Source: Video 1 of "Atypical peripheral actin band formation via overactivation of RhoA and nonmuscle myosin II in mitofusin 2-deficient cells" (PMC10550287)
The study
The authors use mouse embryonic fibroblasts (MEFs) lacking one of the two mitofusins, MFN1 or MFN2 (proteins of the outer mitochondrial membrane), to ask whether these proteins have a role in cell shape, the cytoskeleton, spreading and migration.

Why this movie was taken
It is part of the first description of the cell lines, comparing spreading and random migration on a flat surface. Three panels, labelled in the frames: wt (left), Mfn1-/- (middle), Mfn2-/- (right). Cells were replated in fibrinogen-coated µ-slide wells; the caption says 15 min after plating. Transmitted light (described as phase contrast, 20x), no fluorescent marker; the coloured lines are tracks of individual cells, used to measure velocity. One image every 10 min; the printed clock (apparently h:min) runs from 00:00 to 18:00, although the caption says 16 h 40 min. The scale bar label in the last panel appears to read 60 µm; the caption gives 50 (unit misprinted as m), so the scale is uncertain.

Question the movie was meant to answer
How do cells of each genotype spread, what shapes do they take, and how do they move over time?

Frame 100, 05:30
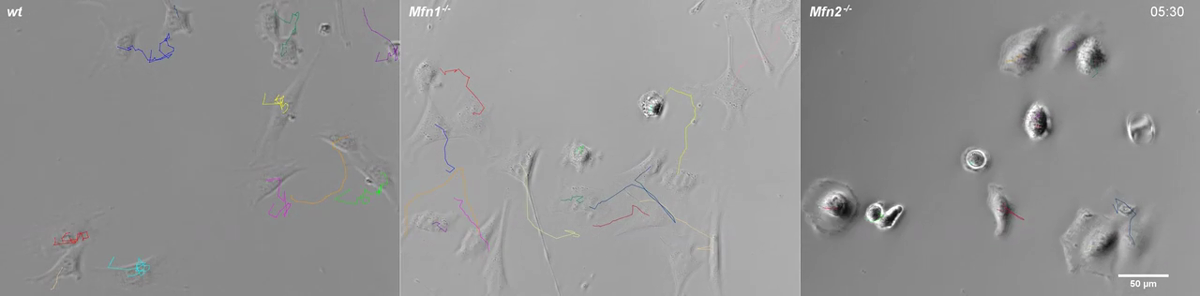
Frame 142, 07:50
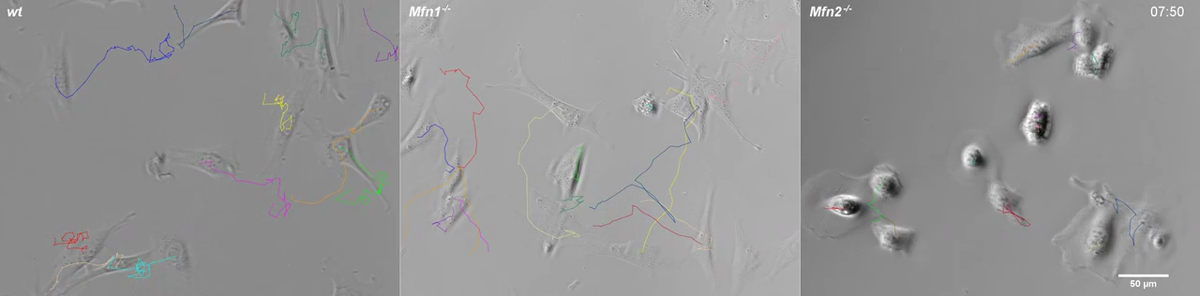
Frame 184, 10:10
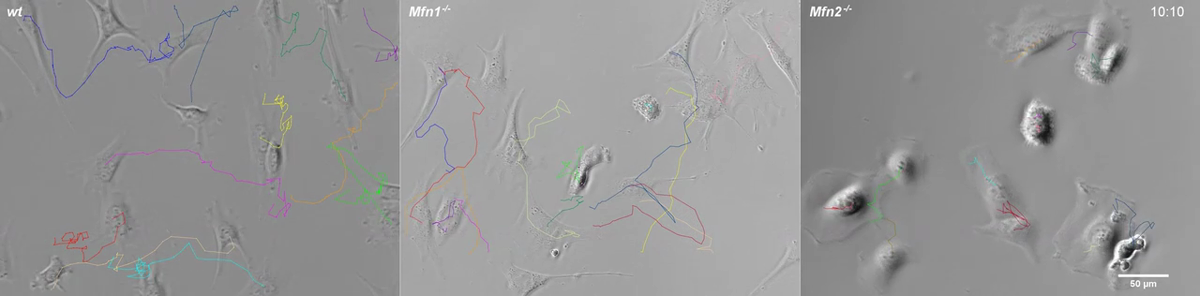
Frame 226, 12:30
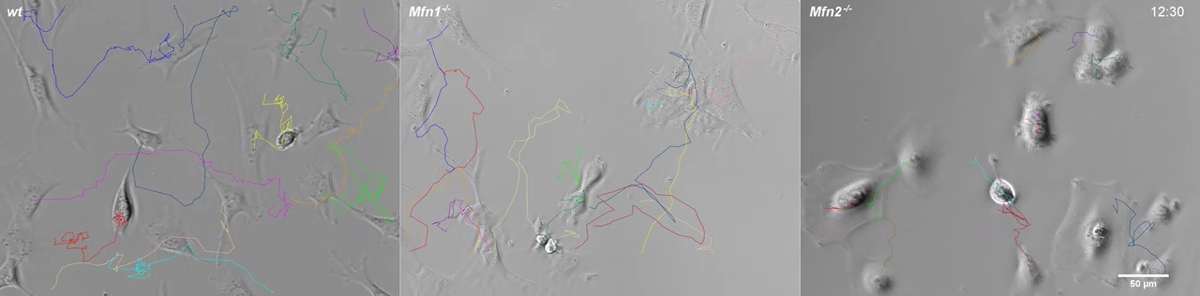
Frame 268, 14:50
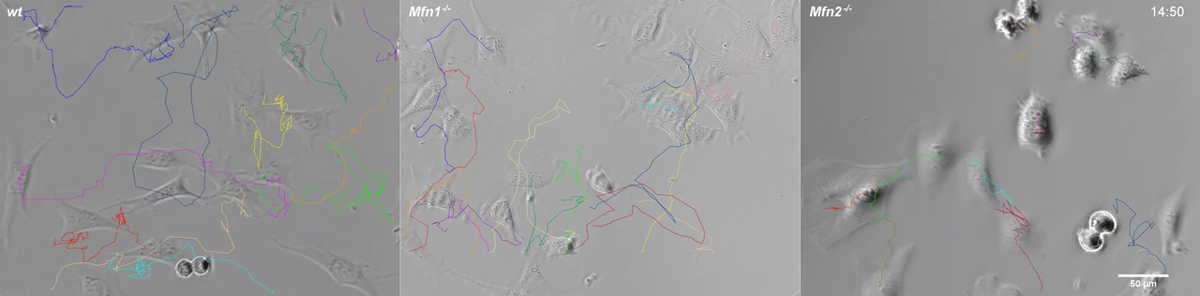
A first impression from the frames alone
Cell body rounds inside a lamella that stays spread, holds a compact form for about seven hours, then flattens without dividing. Seen: the spread body gathers by 05:30 and is a small, sharply refractile sphere at 06:10, while the thin lamella around it persists. It becomes lens-shaped by 06:40-07:10 and stays refractile until about 12:50; by 13:20 the bright outline is gone. No daughters appear. Known: rounding for mitosis normally brings most of the margin in. Inference: either the central cortex contracts independently of the adherent margin, or the cell attempted division and slipped back without cytokinesis. Ring-like detail in the body at 08:10-09:10 may be an interphase nucleus, which favours the first. Body rounding and edge retraction look separable here, and the notes only mention the compact body.

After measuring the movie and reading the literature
Cell balls up inside its still-spread skirt
In one cell lacking mitofusin 2, the thick central part pulled into a ball within about half an hour while the thin outer skirt stayed flat and even edged outward; the ball became a lens and sank back over hours, and no daughter cells appeared.

What cannot be tested comes first: the movie has no DNA, actin, myosin or height signal, so whether this cell was in mitosis is undecided, and one cell says nothing about MFN2.

A fibroblast that rounds for division normally lets go of its margin. In the Mfn2-/- panel, 3 of 3 mitoses followed do so. For two this was measured: margin texture falls from 4.9 to 1.0 in the neighbour at 5:10, and from 4-5 to 0.3 in a wide cell at 14:30; the third was judged by eye.

The focal cell (1 cell, 1 episode) differs. Until 5:20 it is a disc, granular to a ruffled edge. At 5:30 the centre gathers and at 5:40-6:10 it is a sharp sphere about 25 µm across in a clear sheet. Texture in the sheet falls from about 7 to about 1 while the core rises, and the edge does not come in. The sphere turns oval at 6:20 and lens-like by 7:00, then fades over about six hours; the sheet grows and no daughters appear by 18:00. The first reader saw this correctly, except that the true sphere lasts 30-60 min.

I lean towards contraction of the central cytoplasm in interphase (about 48%). Nucleus-like rings are visible before and again from 8:20, recovery is slow, and another cell held a compact body in a wide lamella for hours before a normal division. High RhoA and myosin activity in these cells is reported. Against this, the paper finds the centre of Mfn2-null cells softer, with lower membrane tension, and actin enriched at the border. A mitosis with retained margin that slipped or failed to cleave is nearly as likely (about 38%): the circular phase is as long as a normal one, the next shape is oval, and a late oval outline could be a second nucleus. A body lying on the cell is less likely (about 9%), though a small ball does sit on a sheet nearby.

No repeat was found in sampled frames of 0 of 5 other movies or among the detections viewed in this one. Low contrast limits both.

Fig. 1, the figure for this movie, stops its shape analysis at 240 min; none of the five figures opened shows the event. Interphase rounding by actomyosin is known, but with the margin detaching (PMC10165398). What remains is one well-resolved example of body rounding without edge retraction. A DNA marker and a focal stack, counted in all genotypes, would decide it.

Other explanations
1. Mitosis with a retained margin, ended by slippage or failed cytokinesis, about 38%. For: the circular phase (5:40-6:10) is about as long as normal rounding here; it turns oval at 6:20, as in anaphase; the neighbour divided 10-20 min before. An oval outline in the lamella at 14:30-18:00 could be a second nucleus or a hollow between folds. Against: 3 of 3 followed mitoses lost the margin; no furrow at 10-min sampling; no two equal nuclei resolved.

2. A separate rounded body on, or inside, a flat cell, about 9%. For: early doublet and ring-in-ring images; elsewhere in this panel a small refractile ball does arrive at 6:40 and sit on a thin sheet. Against: that ball is about 10 µm, appears abruptly and the host stays granular; in the focal cell the granules leave the sheet as the sphere forms, over 2-3 images and in place; the early bodies merge by 2:10; no other nucleus is clear in the sheet at that time.

3. Transient injury or abortive death with recovery, about 4%. Against: no blebs or fragments at 5:30-6:10; it later spreads larger.

4. Focus or optical artefact, about 1%. Against: neighbours keep their appearance; texture moves from annulus to core; the same measure behaves as expected on controls.

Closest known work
Nearest opened: PMC10165398 (passages). Interphase cells round by ROCK-dependent cortical remodelling after partial loss of adhesion; calyculin A alone suffices. Same: contractile rounding outside mitosis. Differs: there the margin detaches, leaving retraction fibres; here the sheet stays. It also cites that mitotic cells forced to adhere strongly remain flat, unlike a sphere in a skirt. What is left as new: one reversible episode in which the body rounds without margin release.
PMC10550287 (source, opened by passages and figures): RhoA/myosin overactivity, no such event.
Abstracts only, not opened: PMC9106588 (focal adhesion disassembly is needed for mitotic rounding), PMC10104879 (mitotic integrins reduce matrix adhesion), PMC5505699 (mitotic entosis, rival 2).
Searches for Mfn2 with cytokinesis failure or polyploidy and for body contraction in a persistent lamella returned no match; they cover titles and abstracts only.

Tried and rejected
Lamella area by global threshold: merged the neighbour and lost the sheet; replaced by radial texture, then checked on two mitoses. Early cell-in-cell reading: bodies merge before spreading. A possible second case at the right edge, 6:40-9:50: a small ball on another cell, not a rounded body. Counting nuclei: not resolvable. Genotype comparison: not made; panels differ in contrast and not all detections were viewed. Video 6 not opened.

